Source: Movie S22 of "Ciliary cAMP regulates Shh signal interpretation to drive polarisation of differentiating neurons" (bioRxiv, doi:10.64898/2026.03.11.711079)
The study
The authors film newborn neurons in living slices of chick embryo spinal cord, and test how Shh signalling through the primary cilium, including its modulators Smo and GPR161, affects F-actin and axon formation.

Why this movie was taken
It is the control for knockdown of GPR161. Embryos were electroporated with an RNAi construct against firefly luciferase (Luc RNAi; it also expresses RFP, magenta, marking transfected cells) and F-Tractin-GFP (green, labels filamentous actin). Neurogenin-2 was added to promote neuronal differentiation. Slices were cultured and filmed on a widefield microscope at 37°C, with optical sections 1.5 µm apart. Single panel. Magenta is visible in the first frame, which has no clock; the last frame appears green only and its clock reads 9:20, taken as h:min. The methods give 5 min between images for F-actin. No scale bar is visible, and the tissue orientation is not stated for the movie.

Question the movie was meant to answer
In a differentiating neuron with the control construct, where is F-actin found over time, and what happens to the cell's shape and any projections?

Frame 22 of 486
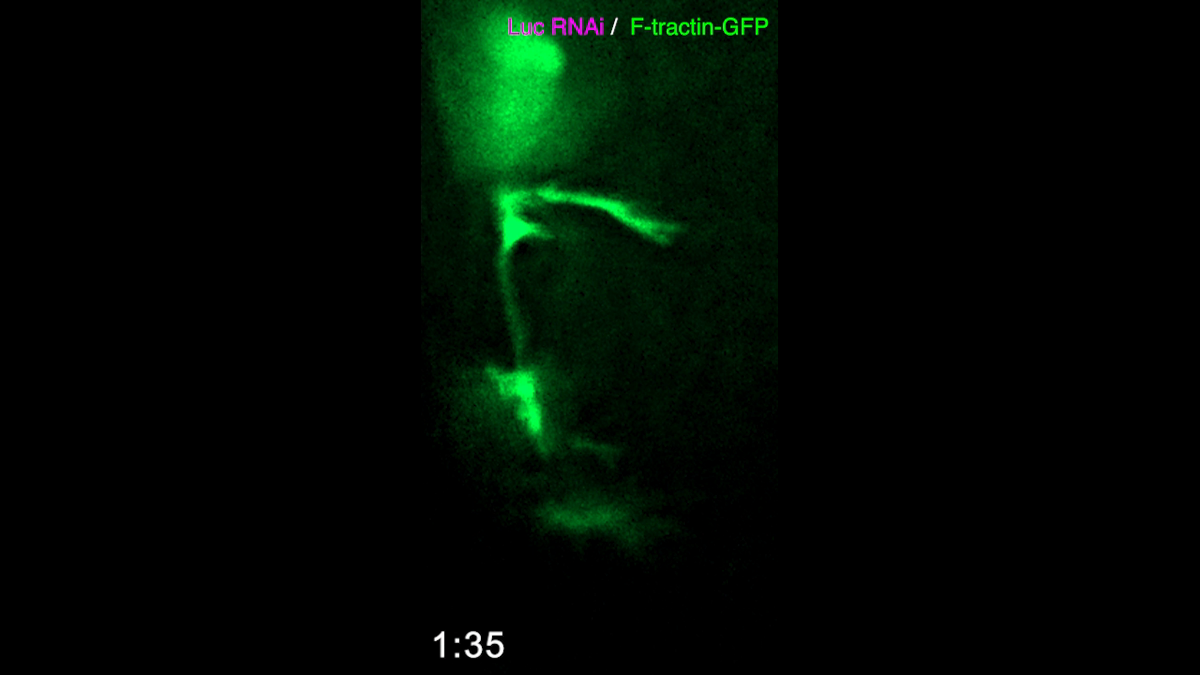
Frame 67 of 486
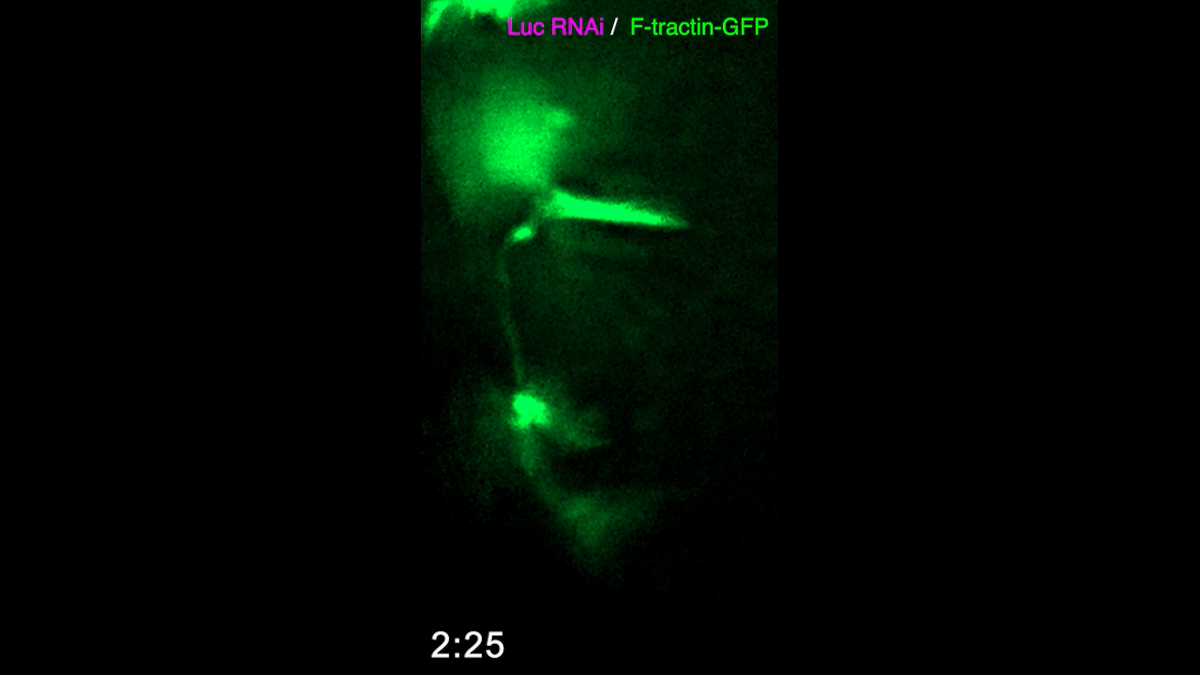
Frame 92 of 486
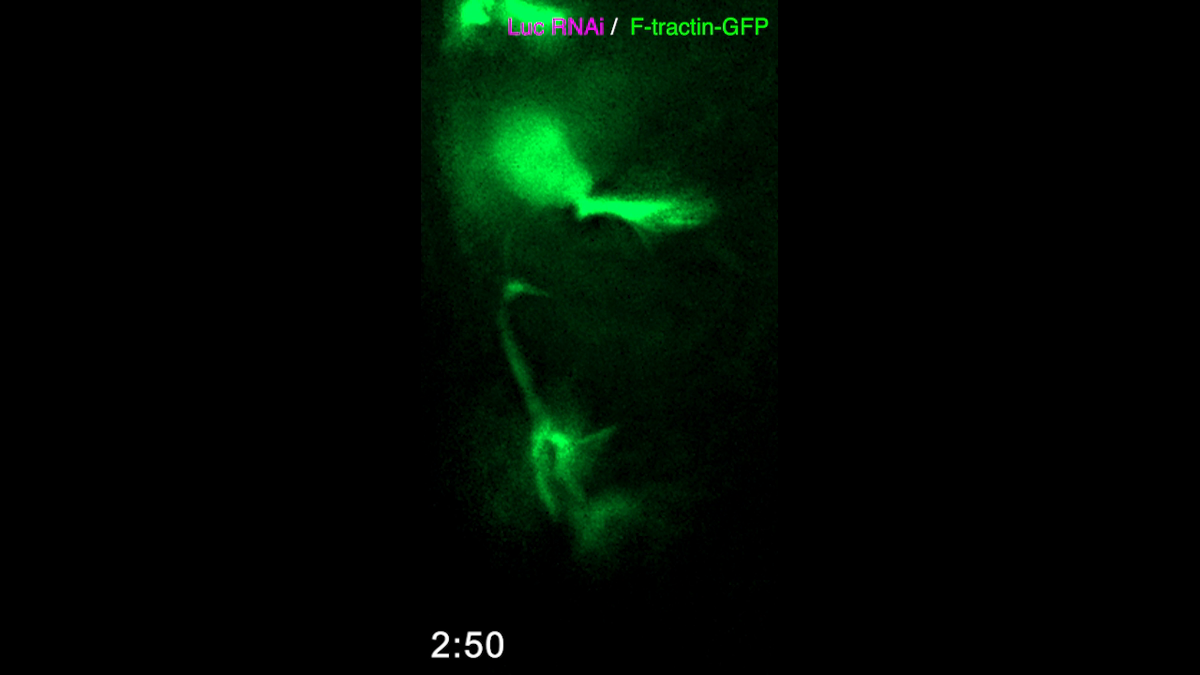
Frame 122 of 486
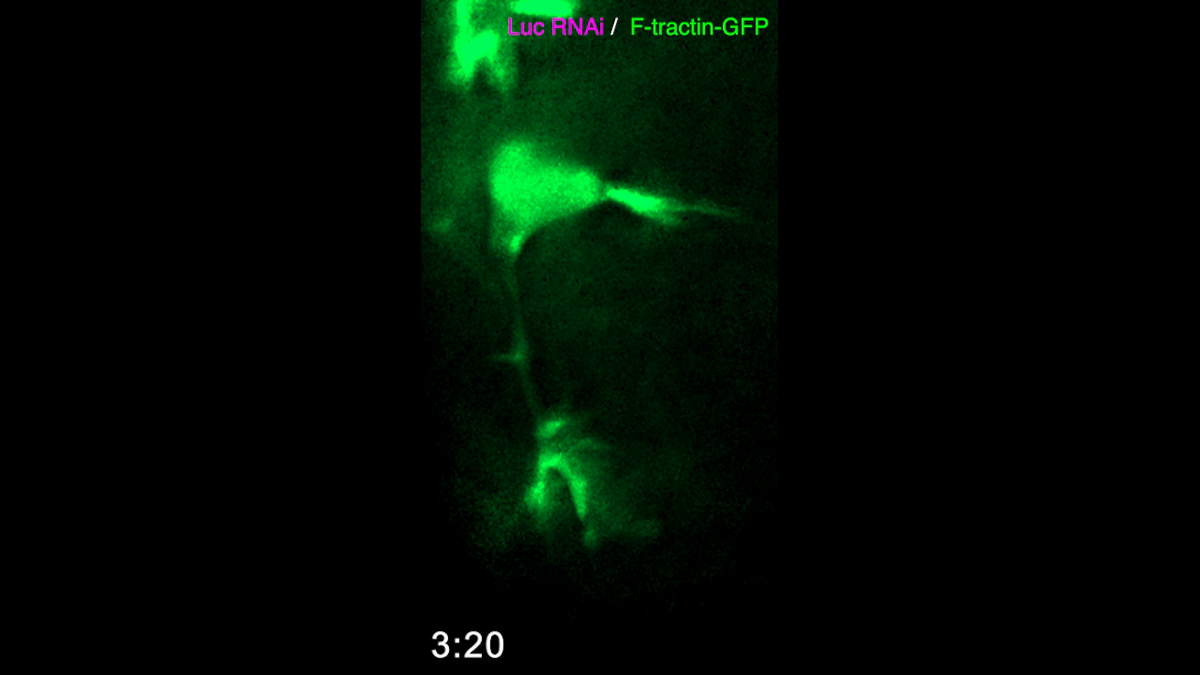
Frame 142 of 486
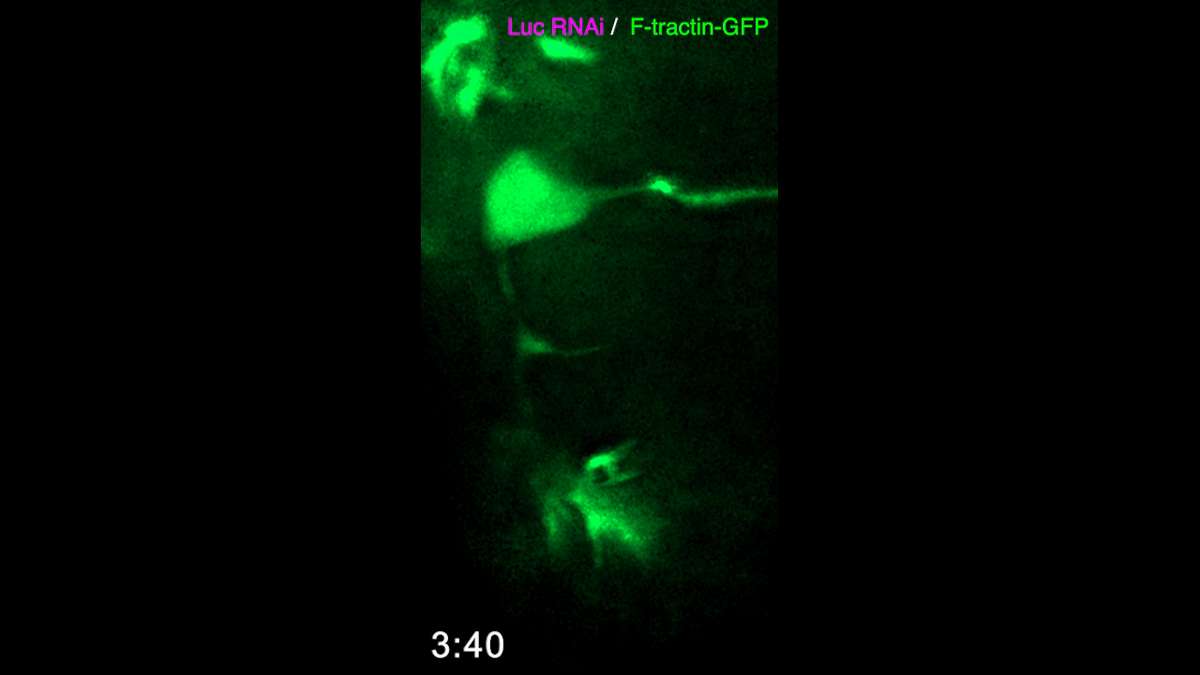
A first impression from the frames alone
A shared branch point resolves into two processes that leave separate corners of the soma. At 1:35 the side process and older shaft share an actin-rich junction beside the soma. At 2:10 they meet in a Y with a short stem to the soma. By 2:50 the soma tapers straight into the side process, and by 3:20 each process leaves its own corner. The notes treat this as soma approach and actin consolidation, but the changing topology suggests that the soma moved into, or absorbed, the branch point. In other work, migrating interneurons move the nucleus up to a branched leading process and withdraw the unselected branch. The later loss of the side process fits that pattern, so the cell may be choosing a migration route as well as an axon. Blurred early focus is a serious alternative.

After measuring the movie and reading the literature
One neuron's cell body may absorb a fork
In one control chick spinal neuron, two processes that first joined just outside the cell body came to leave from separate corners of it within about an hour, most simply because the cell body moved onto the fork, although a blurred start leaves a hidden second attachment possible.

What cannot be tested comes first. This movie shows F-actin in one cell, without membrane, nucleus or centrosome markers and without its z-stack. Whether the fork is truly taken into the soma is therefore an inference.

The first reader's description holds. At the start, an older shaft and a side process meet at a crisp elbow below a blurred soma. A Y with a short stem follows. By about 3:05-3:20 each process leaves its own corner of a triangular soma.

To measure this, I traced the brightest route from shaft to side process. With the soma outline at half height, none of the route crosses the soma at 12 of 12 points from 1:30 to 2:30. The share then climbs to 43% by 3:20. A stricter outline gives the same order, starting ten minutes later. Looser outlines do not: they already overlap many early routes, because blur and bright actin are swept in. Late routes skirting the soma also cost only 5-38% more. The direction of change is supported by eye and by the stricter outlines; the exact moment is not.

The soma advances about 5 µm in 55 minutes, while the side process does not follow it. The soma edge sharpens about twofold, yet the processes are sharp from the start and do not sharpen with it. That favours a soma moving to a fork, partly in depth (about 60%). A second attachment hidden in the early blur remains the main rival (about 25%), helped by the strand seen apart from the elbow at 1:55-2:00.

The migration-route idea fits poorly (about 10%). The soma draws out towards the side process, and that process is the one later lost. From f149 to f479 the soma stays within y 197-237, without advancing along the axon. In migrating interneurons one branch retracts before the nucleus moves (PMC10695954); here the loss came after the soma had reached the fork.

None of five other movies gives a clear repeat. S23 is a partial parallel under knockdown, S14 runs in the opposite order, S24 keeps its branch point on the axon, S17 has none nearby, and S2 is unreadable. A cyclopamine still in Fig 4D looks similar, but its movie was not opened.

The paper prints this same cell in Fig 5A and S6A, showing all three stages, but marks only axonal actin accumulations. The sections read do not discuss the fork. Forked processes with moving cell bodies are known in interneurons, and one forked axon losing a branch is known in zebrafish spinal cord (PMC6584357). What is left is a modest single-cell example, whose cause and consequence are untested.

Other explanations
1. Two soma attachments existed from the start and focus or projection hid one (about 25%). For: soma sharpness doubles; early mask overlap at loose thresholds; detached upper strand at f39-f44. Against: processes are crisp throughout, and the elbow and the Y are in focus.
2. Attachments slid or were rebuilt with little soma movement (about 10% alone, probably a contributor). For: strands re-form at f29-f49; S14 shows such rebuilding with a membrane marker. Against: 47 px soma advance.
3. Field drift or splice (under 5%): side process does not follow the soma, and image changes come in regular 5-frame steps.
4. Side process from another cell (under 5%): soma tapers continuously into it at f94-f124.

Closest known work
Nearest opened: PMC10695954 (passages). Interneuron growth cones split, one end branch is stabilised and the other retracts before nucleokinesis; branches from the soma/swelling allow a change of direction; ciliary cAMP/cGMP affects this. Same: a soma with competing processes, and ciliary cAMP context. Differs: here the soma reaches the fork while both arms persist, draws out towards the arm that is lost, and does not move on. Left as new: one spinal neuron in which a fork outside the soma appears to become two soma attachments.
PMC6584357 (passages): zebrafish spinal neurons; one forked axon with two ventral branches, one quickly retracted. No soma absorption in passages read.
PMC7642122 (passages): interneuron leading-process branches extend and retract during nucleokinesis.
PMC11536041 (passages): axon and dendrite sharing a stem arise by collateral or bifurcation in culture. No loss of stem into the soma in passages read.
PMC5081974 (listing only): neuron migration in dorsal spinal cord.

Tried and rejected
Threshold sweep of the route test: the zero early overlap holds at 0.5 and 0.65 but not 0.35 or 0.25, so the exact switch time is not claimed. Bottleneck brightness did not separate early from late (13-67 up to f74, 7-36 later along the soma-avoiding route). Soma tracking before f64 set aside. Edge profiles at x=570 mix soma and process. Late process widths are inflated by splaying and near-saturation. Migration along the axon was looked for and not found. Searches gave no direct match, but cover only open titles and abstracts. An earlier draft said 13 early points; the count is 12.

